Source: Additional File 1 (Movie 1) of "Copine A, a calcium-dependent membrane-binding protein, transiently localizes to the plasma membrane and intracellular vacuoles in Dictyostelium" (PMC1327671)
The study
Copines are soluble proteins with two C2 domains, a type of domain known to bind phospholipids when calcium is present, and an A domain. The authors identify copine genes in the amoeba Dictyostelium discoideum and characterise one of them, CpnA, including where it is found in the cell.

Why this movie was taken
To follow tagged CpnA in living, starved cells. Wildtype (NC4A2) cells overexpress CpnA with GFP fused to its N-terminus; this single fluorescence channel, shown in grey, reports where GFP-CpnA is. Cells were washed in starvation buffer, placed on a glass-bottom dish and filmed 5.5 h into starvation by laser scanning confocal microscopy (60x water-dipping objective). One panel, one image every 2.5 s, 21 frames; no clock or scale bar is visible in the first and last frames. The caption concerns a single cell; part of another bright object is also in view at the upper right.

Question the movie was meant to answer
Where in a starved cell is GFP-CpnA, and does its distribution change over time?

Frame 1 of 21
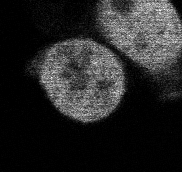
In this cell GFP-CpnA is mostly cytosolic: it fills the cytoplasm right up to the edge, with no brighter rim that would mark a pool bound to the plasma membrane. Several dimmer regions inside the cell hold less of the protein. They are probably vacuoles and perhaps the nucleus, but without a second marker I can't assign them, and none has a bright outline suggesting CpnA on its membrane.

CpnA has two C2 domains, which in other proteins dock onto phospholipids when calcium rises and let go when it falls, so its location could act as a readout of local calcium. The A domain probably binds partner proteins, which CpnA could then carry to a membrane. By 5.5 h of starvation, Dictyostelium cells are normally becoming aggregation-competent, relaying cAMP pulses that are known from other work to evoke calcium influx. The movie therefore tests whether CpnA stays soluble or moves to membranes over about 50 s; calcium itself is not measured.

The cell is rounded, with only a faint extension on the side away from its neighbour, perhaps a thin protrusion mostly outside the optical section. The adjacent object is probably another expressing cell, also diffusely filled with GFP-CpnA. Because the protein is overexpressed, a small membrane-bound fraction could be hidden beneath the cytosolic signal.

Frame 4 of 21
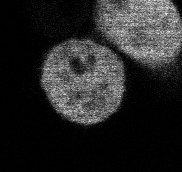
GFP-CpnA stays cytosolic over these 7.5 s. The cell edge is no brighter than the interior, and no internal compartment has gained an outline, so there is no sign of CpnA binding membrane so far.

The organelles, however, are moving through the cytoplasm. The dim central patches have dispersed, while two compartments on one side of the cell have become darker and better defined, the larger one lengthening toward the centre. They exclude CpnA strongly, as fluid-filled vacuoles would. They may be endosomes or contractile vacuole bladders, which fill in dilute buffer, but they could simply have drifted into the optical section. Such rapid rearrangement makes the nucleus a less likely explanation for the patches that shifted.

The faint extension faded within about 5 s, as did a similar faint region beside the neighbour. Both cells probably withdrew thin protrusions or moved them out of the section, so their surfaces seem active although CpnA has not relocated.

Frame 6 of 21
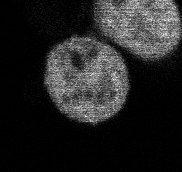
GFP-CpnA remains soluble through another 5 s: neither cell gains a bright rim, and the protein still surrounds the internal compartments without outlining them. If calcium pulses do drive CpnA onto membranes, none strong enough to do so has occurred yet, or the bound fraction is too small to see above the overexpressed cytosolic pool.

The two vacuole-like compartments have persisted near the same side of the cell, so they are more than a momentary gap in the cytosolic signal. In the opposite half, several smaller, dimmer compartments have become clearer and now lie in a loose row. They are probably vesicles carried by motors or cytoplasmic flow, although movement through the optical section would look similar.

The cell has shifted slightly as a whole while staying round, and the neighbour's near margin has drawn back, with its faint fringe disappearing. This fits slight retraction or tilting of the neighbour, without any accompanying change in CpnA.

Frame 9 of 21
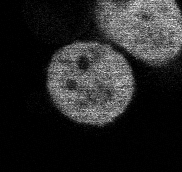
GFP-CpnA is still cytosolic after another 7.5 s, with no bright rim at the plasma membrane and no outline on any compartment. What changes is the organelles that exclude it. The larger vacuole was elongated and is now compact and round, and a second one, barely visible before, has become a distinct round compartment deeper in the cell.

Rounding is what a fluid-filled vacuole would do as it swells, and contractile vacuole bladders are known to round up as they collect water. An endosome relaxing after being stretched, or a tilted vacuole turning in the optical section, would look similar. CpnA stays out of both lumens and shows no visible enrichment on their membranes.

The compartment nearest the neighbour has faded, so the pair I described earlier did not last. The row of small dim compartments has given way to a broader, patchy region of lower CpnA, probably clustered vesicles, though the nucleus is possible.

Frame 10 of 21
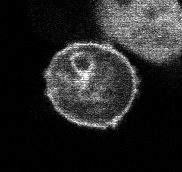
Within one 2.5 s interval, this cell moves much of its GFP-CpnA from cytosol to membranes. The plasma membrane is lined around its whole circumference, the large vacuole has gained an outline, and the peripheral cytosol has lost about 40% of its signal while the cell's total barely changes, so existing protein has been redistributed. A soluble protein can diffuse across a cell this size in about a second, so diffusion and capture would suffice.

The cell surface changes in the same interval. The optical section widens by about a tenth in area and small bumps appear at the edge, which looks like a brief loosening of the cortex or small blebs, though flattening or vertical movement could also enlarge the section.

The likely trigger is a calcium rise throughout the cell that lets the C2 domains bind phospholipids. Calcium isn't measured, and a lipid change or A-domain partner could contribute. The neighbour's CpnA remains diffuse, so the two cells do not respond together.

The brightest CpnA lies beside the vacuole, probably on packed or folded membrane. The second round compartment is no longer distinct. The part of the dim patchy region nearest this bright mass has gained CpnA, favouring vesicles there, but its far part has dimmed with the cytosol and could still be the nucleus, from which CpnA is known to be absent in fixed cells (PMC6048903).

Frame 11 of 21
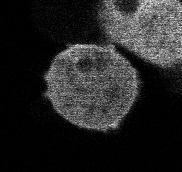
Most of the GFP-CpnA has already let go of the membranes and returned to the cytosol, so binding is reversible and brief. Diffuse to bound to largely diffuse again took no more than 5 s. The cytosol brightens to about four fifths of its level before the episode as the plasma membrane loses its sharp line, as expected if the same molecules are released. Release is not complete: a weak, uneven rim of CpnA remains at the cell edge, and a small patch beside the vacuole.

The vacuole has lost its outline while its lumen still excludes CpnA, so the protein probably unbound rather than the compartment leaving. The bright membrane next to it has also blended into the cytosol. Loss from all these sites together suggests a cell-wide signal ending, probably calcium being pumped out or into stores so that the C2 domains let go of lipid.

The cell outline stays enlarged and angular, with bumps still at its edge, so the surface change outlasts most of the CpnA binding. This makes it unlikely that the wider outline is only the bright rim making the edge easier to see.

The neighbour's CpnA is still diffuse. A large compartment there excludes it more clearly now, having either swollen or moved into the optical section.

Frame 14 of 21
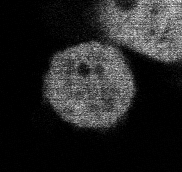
GFP-CpnA finishes leaving the membranes and stays in the cytosol. The weak rim at the plasma membrane is essentially gone within the first 2.5 s, as is the bright patch beside the vacuole, and neither returns over the next 5 s. The cytosol recovers more gradually, reaching over nine tenths of its earlier brightness, and the cell's total signal is unchanged, so CpnA was released rather than degraded or lost. The whole episode lasted less than 7.5 s. After an imposed cAMP stimulus, CpnA stays at the plasma membrane for about 15 s on average, usually faintly or not visibly (PMC6048903), so a strong, shorter episode may reflect a spontaneous signal more than a cAMP pulse.

The cell outline also draws in during the first 2.5 s and its bumps mostly smooth out over the interval, consistent with the cortex recovering after the binding episode, though the section stays slightly larger than before.

With CpnA soluble again, the organelles show as unlabelled lumens. The large vacuole remains dark, and a smaller compartment beside it sharpens into a round one, either filling or moving into the optical section. The dim patch on the opposite side lies mainly where CpnA did not accumulate during binding, so it need not be vesicles that shed CpnA; the nucleus is as likely. The neighbour's CpnA is still diffuse.

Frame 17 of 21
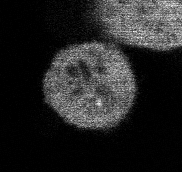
GFP-CpnA stays cytosolic through most of these 7.5 s, then in the last 2.5 s gathers in one small bright spot within the region of probable clustered vesicles. The plasma membrane and the large vacuole gain no outline, so this isn't a repeat of the cell-wide binding. The spot may be a single vesicle or tight cluster that has captured CpnA, through a local calcium release or a membrane that binds it more readily. A vesicle already carrying CpnA could also have moved into the optical section, and one frame can't separate these.

The large vacuole stays round at first, then becomes narrow and elongated as another CpnA-excluding compartment appears beside it. A softer, partly emptied vacuole could deform this way, as could one pulled along the cytoskeleton or turned in the section. Its membrane doesn't recruit CpnA during the change.

The neighbour's margin steadily draws back, probably through movement or retraction, while its CpnA remains diffuse.

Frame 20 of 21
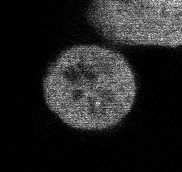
The single CpnA-rich spot brightens, then loses about half its signal but persists, while the rest of the GFP-CpnA stays cytosolic. It peaks within 2.5 s, when it sits at the edge of a compartment that excludes CpnA, is much dimmer by the next frame, and is a small but distinct point at the end. It holds nearly the same position for 7.5 s, so a vesicle passing sideways is unlikely. Binding followed by partial release, perhaps at a local calcium source, would look like this, but so would a CpnA-bearing vesicle or cluster drifting through the optical section. The plasma membrane and vacuoles gain no outline, so no comparable cell-wide signal occurs.

The elongated vacuole becomes more compact and its neighbour broadens, leaving the two close together without clear fusion. A smaller compartment sharpens nearby, while the one beside the spot fades, by filling and emptying or by moving through the section; CpnA marks none of their membranes.

The adjacent cell's margin flattens and recedes near this cell and shifts slightly outward on its free side, consistent with reshaping or movement, while its CpnA stays diffuse.

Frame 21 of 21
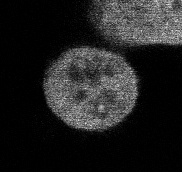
GFP-CpnA remains cytosolic as the movie ends, except in the small spot within the probable vesicle cluster, which is rounder and a little clearer. It lies slightly farther from the neighbour, a shift only partly matched by the cell's own small movement. The spot has now lasted 10 s, so a persistent CpnA-bearing vesicle or cluster moving through the optical section fits well, though some release and rebinding is possible.

The CpnA-excluding vacuoles keep rearranging. The close pair has blurred together without clear fusion, and another dim compartment has appeared beside it, by filling or entering the section. None gains an outline.

Over about 50 s, then, this cell shows a single cell-wide binding episode, with no repeat in the final 25 s or so and none visible in the neighbour. That fits CpnA as a mostly soluble protein recruited briefly by a cell-specific signal, probably calcium, though one event cannot establish a rhythm.

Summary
CpnA in this starved cell behaves as a soluble protein that can switch briefly to membranes. From 0 to 20 s GFP-CpnA fills the cytosol and stays out of vacuole-like compartments, which shift and change shape. At 22.5 s it lines the plasma membrane and large vacuole and collects on membrane beside it, while the peripheral cytosol loses about 40% of its signal and the cell's total is unchanged, so existing protein has moved. The cell outline widens by about a tenth in area and becomes bumpy in the same interval. By 25 s most CpnA is cytosolic again, with a weak rim left; that rim is essentially gone by 27.5 s, and the outline has partly drawn in. The episode therefore lasted less than 7.5 s. C2 domains are known to bind phospholipids when calcium is present, so a brief calcium rise throughout the cell is the likely trigger, although calcium was not measured. The neighbour's CpnA stays diffuse. From 40 s a small bright spot appears in the probable vesicle region, peaks at 42.5 s, is much dimmer by 45 s and persists to 50 s, without cell-wide binding. The vacuoles keep rearranging throughout.

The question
The movie answers the question clearly for this cell during these 50 s: GFP-CpnA is mainly cytosolic, and its distribution changes once across the whole cell, briefly and reversibly. Frames 1 to 9 show the diffuse state, frame 10 the binding to the plasma membrane and internal membranes, frame 11 the partial release with a remaining rim, and frames 12 to 21 the return to cytosol, apart from the late spot. It answers only partly for starved cells in general. Companion movies show repeated episodes in single cells and unsynchronised episodes in a small aggregate, but this one event cannot show periodicity, what triggers binding or which organelles are involved. Overexpression may also hide a small bound pool.

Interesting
1. CpnA reached the plasma membrane and internal membranes within the same 2.5 s interval, while the neighbour did not respond. This could mean a cell-wide signal generated separately in each cell. After added cAMP, CpnA stays at the plasma membrane for about 15 s on average and is often not visibly recruited (PMC6048903), so this shorter, stronger episode may have another source. I am confident of the pattern, less so of the cause. Faster imaging with a calcium reporter, calcium chelation and C2 mutants would test it.

2. A CpnA spot persisted in the probable vesicle region from 40 s, long after the cell-wide release. It could be a vesicle with higher affinity for CpnA, a local calcium source or an overexpression aggregate. In a companion movie a bright internal spot also outlasts the cell-wide binding in one cell. My confidence is low, because drift through the section could explain its brightness changes. Volume imaging with endosome and contractile vacuole markers, and tagging at native expression levels, would help.

3. The cell outline expanded and grew bumps in the same interval as binding, at 22.5 s, stayed enlarged at 25 s and drew in at 27.5 s. The same signal might briefly loosen or remodel the cortex. Companion movies show an enlarged outline or a bleb-like bulge at some binding events, but a change of focus could contribute and the order of events is not resolved. Co-imaging F-actin and a membrane marker, including in cpnA-null cells, would show whether the two are linked.

